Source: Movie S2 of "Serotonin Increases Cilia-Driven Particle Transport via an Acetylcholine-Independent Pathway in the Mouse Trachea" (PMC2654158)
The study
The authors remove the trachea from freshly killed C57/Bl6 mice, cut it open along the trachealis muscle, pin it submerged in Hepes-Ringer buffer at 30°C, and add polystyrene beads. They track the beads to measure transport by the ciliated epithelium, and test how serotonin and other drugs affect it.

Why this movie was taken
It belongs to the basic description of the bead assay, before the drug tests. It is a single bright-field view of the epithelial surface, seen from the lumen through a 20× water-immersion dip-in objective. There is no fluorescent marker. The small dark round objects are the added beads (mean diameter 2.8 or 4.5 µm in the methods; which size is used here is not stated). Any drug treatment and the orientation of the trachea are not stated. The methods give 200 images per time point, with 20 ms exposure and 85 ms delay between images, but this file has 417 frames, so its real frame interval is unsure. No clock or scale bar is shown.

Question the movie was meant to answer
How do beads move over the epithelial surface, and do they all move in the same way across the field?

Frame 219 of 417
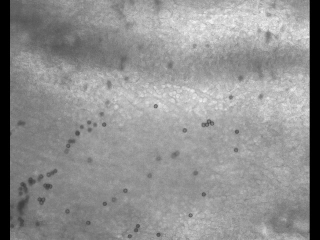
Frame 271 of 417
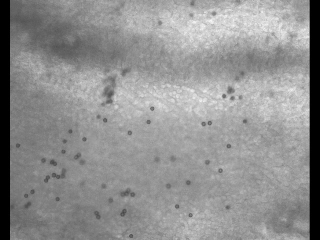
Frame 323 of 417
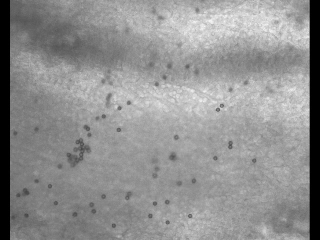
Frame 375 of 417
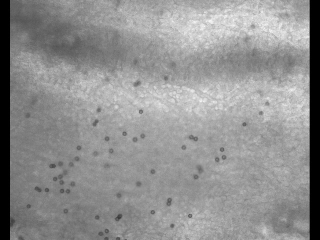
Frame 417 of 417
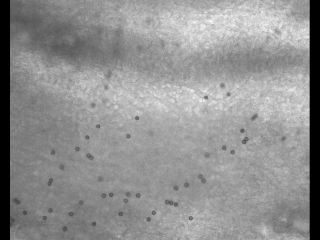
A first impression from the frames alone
A slow transport route becomes fast after its last bead raft leaves. Seen: until about frame 345, single beads on this route move about as slowly as the clumps. After the ring-like raft opens and leaves, single beads and small groups go about 1.6 times as fast, while beads elsewhere speed up far less. The change persists to the last frame. Clump drag alone does not explain it, because single beads were slow too. Inference: the raft may have carried off a sticky or viscous film, local beating may have recovered, later beads may ride higher, or a bead-laden layer may have damped the flow. The first option would mean that the cargo conditions its own route.

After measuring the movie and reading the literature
A mucus-laden bead lane speeds up gradually
In one movie of a mouse trachea, beads on the crowded left-hand lane get about 1.3 times faster at matched positions while distant regions stay constant, but the gain builds up through the movie instead of being switched on when the last bead raft leaves, and its cause was not tested.

Why this lane speeds up is untested: mucus was not labelled, beating was not recorded, and no second movie shows such a route (Movie S1 had too few tracks). What follows describes one trachea.

In this opened mouse trachea, beads on the left travel in an oblique, crowded stream while beads elsewhere move alone. The question was whether the stream becomes fast once its last raft has left.

The local gain is real. After removing repeated frames (200 distinct images), I compared bead speeds at matched positions. Late beads were faster in 33 of 33 trail cells (median 1.32) and in 28 of 28 cells for isolated beads (1.29). Distant controls were faster in 53 of 111 cells, with medians of 0.95-1.02; the right flank rose slightly, 1.07. Frame timing or a global change cannot explain this. Early single beads were indeed about as slow as the clumps.

The claimed trigger is not supported. Speed climbs through the movie, from 1.76 to about 3.5 px per image. A linear rise fits better than a step at raft departure (AIC -587 against -530 or -513), and passage of the raft adds nothing once time and bead load are known. The upper trail sped up before the raft assembled there. The raft is itself fast, and it overtakes a slow single bead. Against a wholly even rise, the gain is somewhat larger in windows split at images 165-175.

Speed falls as local bead load rises (Spearman -0.61), and late traffic shifts about 10 px into a faster lane. Yet these visible factors are not enough: correcting for position, lane, load and height lowers the late gain only from 1.42 to 1.23 [1.12-1.35], and there are just 21 late tracks. Speed also rises at matched load. Invisible mucus draining gradually is my preferred explanation (about 60%), because the authors identify these beads as mucus-trapped and show mucus remnants. Recovered ciliary beating remains possible (about 15%).

The paper reports the contrast between mucus-trapped beads on the left and individual beads on the right. Its speed plots give one mean per time point under drugs, not lanes within a recording. In pigs, mucus bundles and assemblies are already known to move more slowly than free beads. What remains new is modest: one mucus-laden lane that gradually speeds up. The idea that the departing raft conditions its own route is not supported.

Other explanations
1. The raft itself carries off a sticky film. For: lower trail past s=50 is 2.77 (8 tracks) before and 3.85 (3) or 3.56 (7) after; split ratios are largest at 165-175. Against: right-lane values rise through passage, 2.17, 2.47, 2.95, 3.19, 3.08, 3.85, 3.62; raft passage adds nothing to time + load; upper-trail gain precedes it. About 8%.

2. Local ciliary beat recovers after unloading. For: a residual gain of 1.23 remains after lane, load and height; distant controls are flat. Against: no direct evidence; the needed test (fast imaging of beating) cannot be run on this movie. About 15%.

3. Lane shift alone. For: the traffic moves right into a faster lane. Against: 33 of 33 position-matched cells still gain. About 5% as sole cause, a contributor otherwise.

4. Beads ride at a different height. Proxies lowered the gain only from 1.25 to 1.23 after lane and load, but are crude. About 10%.

5. Frame timing, global drug or temperature change. Distant controls 0.95-1.02 and regular images reject it. About 1%.

6. Tracking bias in clumps. Isolated beads gain in 28 of 28 cells and the kymograph needs no linking. About 1%.

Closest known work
Nearest: PMC2654158 (opened): same movie; mucus-trapped beads dragged together beside individual beads. New here: only the within-recording speed-up of that lane, in one movie.

PMC5596833 (opened, passages): piglet mucus bundles move slower than beads (0.3 v about 1 mm/min), unevenly, proposed to be held by MUC5AC. Same: slow strand beside faster transport. Differs: pig, gland bundles, 40 nm beads; no route recovery in passages read.

PMC8620232 (opened, passages): beads collected in rows on mucus threads; thicker assemblies slower. Differs: pig; no before/after lane speed in passages read.

PMC13345036 (opened, passages; preprint): small particles carried by strands move slower than free ones. Differs: pig, particle-size question.

PMC5145217 (opened, passages): related mouse bead assay called mucus-free; no transient mucus lanes in passages read.

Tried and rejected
First tracker with a wrong starting velocity broke links; replaced by one seeded with a measured flow field. My own first reading, that load and lane shift account for most of the change, was rejected by the decomposition: they and height explain about 40-50% of the log gain. Steps at images 165 and 178 lost to a linear trend. Raft passage added nothing beyond time + load. Height proxies did not abolish the gain. Global timing rejected by distant controls. Movie S1 test had too few tracks. Six searches of titles and abstracts gave no report of a mouse tracheal lane recovering speed after mucus left.

